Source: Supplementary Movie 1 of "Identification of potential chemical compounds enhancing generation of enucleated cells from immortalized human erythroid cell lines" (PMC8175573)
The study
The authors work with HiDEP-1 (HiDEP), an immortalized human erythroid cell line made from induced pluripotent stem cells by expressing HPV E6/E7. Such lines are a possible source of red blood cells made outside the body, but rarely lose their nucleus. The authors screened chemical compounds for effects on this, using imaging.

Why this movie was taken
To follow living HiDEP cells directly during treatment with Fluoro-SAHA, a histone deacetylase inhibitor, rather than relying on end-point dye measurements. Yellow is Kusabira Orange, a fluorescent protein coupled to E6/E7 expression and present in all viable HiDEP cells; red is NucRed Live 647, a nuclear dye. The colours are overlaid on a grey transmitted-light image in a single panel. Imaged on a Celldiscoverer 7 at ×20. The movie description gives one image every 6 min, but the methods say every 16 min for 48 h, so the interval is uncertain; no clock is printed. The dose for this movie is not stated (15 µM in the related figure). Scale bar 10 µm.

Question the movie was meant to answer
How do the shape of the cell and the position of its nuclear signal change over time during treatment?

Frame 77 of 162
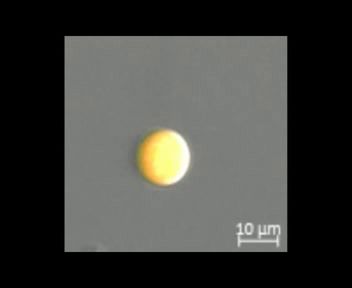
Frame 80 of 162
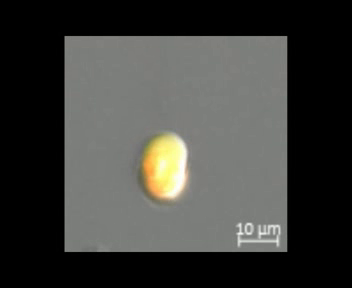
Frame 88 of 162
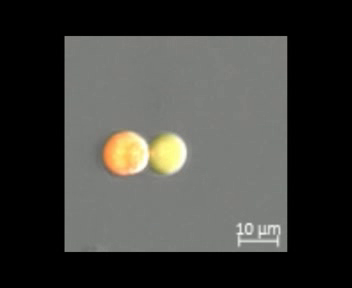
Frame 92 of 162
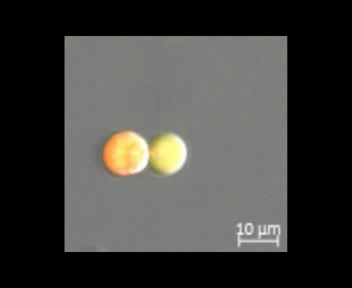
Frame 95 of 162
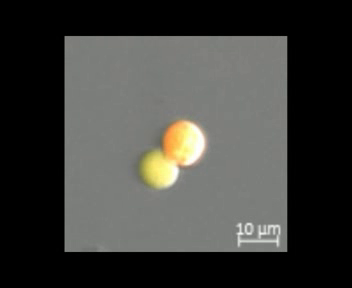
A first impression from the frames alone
Cell pinches into a nucleated body and a large anucleate body within two recorded intervals, with no compact nucleus seen. Seen: after a long spherical phase the cell is elongated with a waist at frame 78. One recorded image later (frame 87 shows it) it is two joined bodies of about 11.5 and 10 µm. NucRed is essentially confined to the larger one, and their estimated volumes roughly add up to the original 14 µm sphere. Established: normal enucleation extrudes a small condensed nucleus with a thin coat of cytoplasm, leaving most of the cytoplasm in the reticulocyte. Here the NucRed-rich partner is the larger body, and NucRed is broad and mottled rather than compact. Inference: this immortalized line may make an anucleate cell by furrow-like shedding of a cytoplast, without the condensation step that a deacetylase inhibitor would be expected to oppose.

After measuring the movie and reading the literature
Red-cell precursor splits with bigger half nucleated
In one filmed drug-treated human red-cell precursor, the cell splits within two recorded intervals into two nearly equal balls and the larger one keeps the DNA dye, whereas normal nucleus loss leaves a small dense nucleus and a larger cell without one.

When a red-cell precursor loses its nucleus it normally expels a small dense nucleus in a thin coat, and the cell left behind keeps most of the cytoplasm (review). This movie was offered as a standard example. The first reader noticed that here the nuclear partner is the larger and its dye looks broad.

What cannot be tested comes first. There are no raw channels, no cytoskeletal marker, no control movie and no inhibitor applied to a filmed cell. Red is clipped over most of the cell, so nuclear size is unknown.

The observation itself holds for the one cell filmed. Each recorded image is held five frames. The sphere at frame 77 is followed by one image of a waisted cell and then by two joined balls. Circle fits give a 12.5-13.3 um sphere, then bodies of about 11-12 and 9.4-10.6 um. The NucRed-rich body takes 57-62% of the volume, and together they make 1.09-1.21 times the original. No second cell was available. Red excess covers about 85% of the usable area of the large body and about 10% of the small one. The gap is modest: a cruder segmentation nearly closes it at frame 109.

In Fig. 3a a second cell, seen in Hoechst alone, expels a broad nucleus in a body at least as large as the anucleate remainder (by eye). Movie 2 keeps a large dye-rich body but sheds several small ones after blebbing. So clean splits number two, and the size order is seen in three treated cells.

The interpretation is partly supported. A waist and neck resemble a furrow, but a nucleus filling most of its cell makes the larger half whenever it is expelled, so geometry suffices. Evidence against an uncondensed nucleus is real: the expelled nucleus in Fig. 3a looks smaller than its intact neighbour's, and sorted nuclei in Supplementary Fig. 1b are small and dark, though that gate favours small objects. A pan-caspase inhibitor reduced enucleation in the population, and later blebbing and swelling fit a link to rupture; but caspase-3 did not rise significantly, and the link to this event is inference.

The authors call the event typical and, in the passages read, do not remark on sizes, though Fig. 3a displays them; they discuss the HDAC paradox. What remains new is a measurement in one cell. It cautions that 'standard' enucleation in this line may differ from normal. Raw stacks, nuclear volumes and product-size ratios in many treated, vehicle and inhibitor-treated cells would decide.

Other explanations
1. Ordinary enucleation with a compact nucleus hidden by clipping, about 18%. For: red clipped; small dark sorted nuclei; authors call it standard. Against: red excess covers 84-86% of the usable area, although blur, dye in coat cytoplasm and clipping could spread it; broad Hoechst in Fig. 3a, 1 cell.
2. Furrow-like cytoplast shedding as a distinct route (first reader), about 12%. For: waist at 78-82, near-equal spheres, narrow neck at 88-92. Against: no furrow marker; expelling any large nucleus also makes a neck. Needs myosin/actin imaging and blebbistatin or ROCK inhibition, which cannot be run here.
3. Faulty division with all DNA to one daughter, about 9%. For: line keeps cycling, round start, 60/40 split. Against: no condensed chromosomes visible, though clipping could hide them; no second DNA mass afterwards. Needs a DNA or spindle marker.
4. Apoptosis or necrosis, about 10%. For: later blebbing, fragments, swelling of the large body; caspase inhibitor effect. Against: no nuclear fragmentation; both bodies keep KuO. Overlaps with the preferred account.
5. Second cell entering focus, about 1%. Against: volume balance and empty field.

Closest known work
Nearest: PMC8175573 (source, opened): same line, drug and event type, called standard enucleation; Fig. 3a already displays a second example. Left as new: only the measured size order and volume balance in one cell.
PMC11529606 (opened, passages): review. Same: nucleus separates from an anucleate cell; cites the source for HDAC inhibition enhancing enucleation in HiDEP while blocking it in primary mouse cells. Differs: pyrenocyte is nucleus plus thin cytoplasm, reticulocyte keeps most cytoplasm, after a marked fall in nuclear size; a typical cleavage furrow is called unlikely.
PMC4646491 (opened, passages): HDAC inhibitors inhibit mouse enucleation, possibly through non-histone targets. Opposite outcome, primary cells.
PMC7366696 (opened, passages): actomyosin rings in human erythroblast division and differentiation; not this size order.
PMC3606290 (opened, passages): derivation of the lines, low enucleation efficiency.
PMC8087448 (not opened, abstract only): caspase-cleaved ROCK1 and apoptotic contraction; a lead only.

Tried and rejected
Second cell entering: rejected. Spliced frames: only uniform 5-frame holds at the event. Nuclear diameter from NucRed: abandoned, clipped and shaded. Watershed volumes: erratic when bodies touch, replaced by circle fits; it still gave the large body as larger, but by little at frame 109. Fig. 3a sizes: eye only. An exact prior paper on this size order or on anucleate division under HDAC inhibition: not found in searches 17-19, 23-25, 30, 31, 34, 37 (titles and abstracts only).

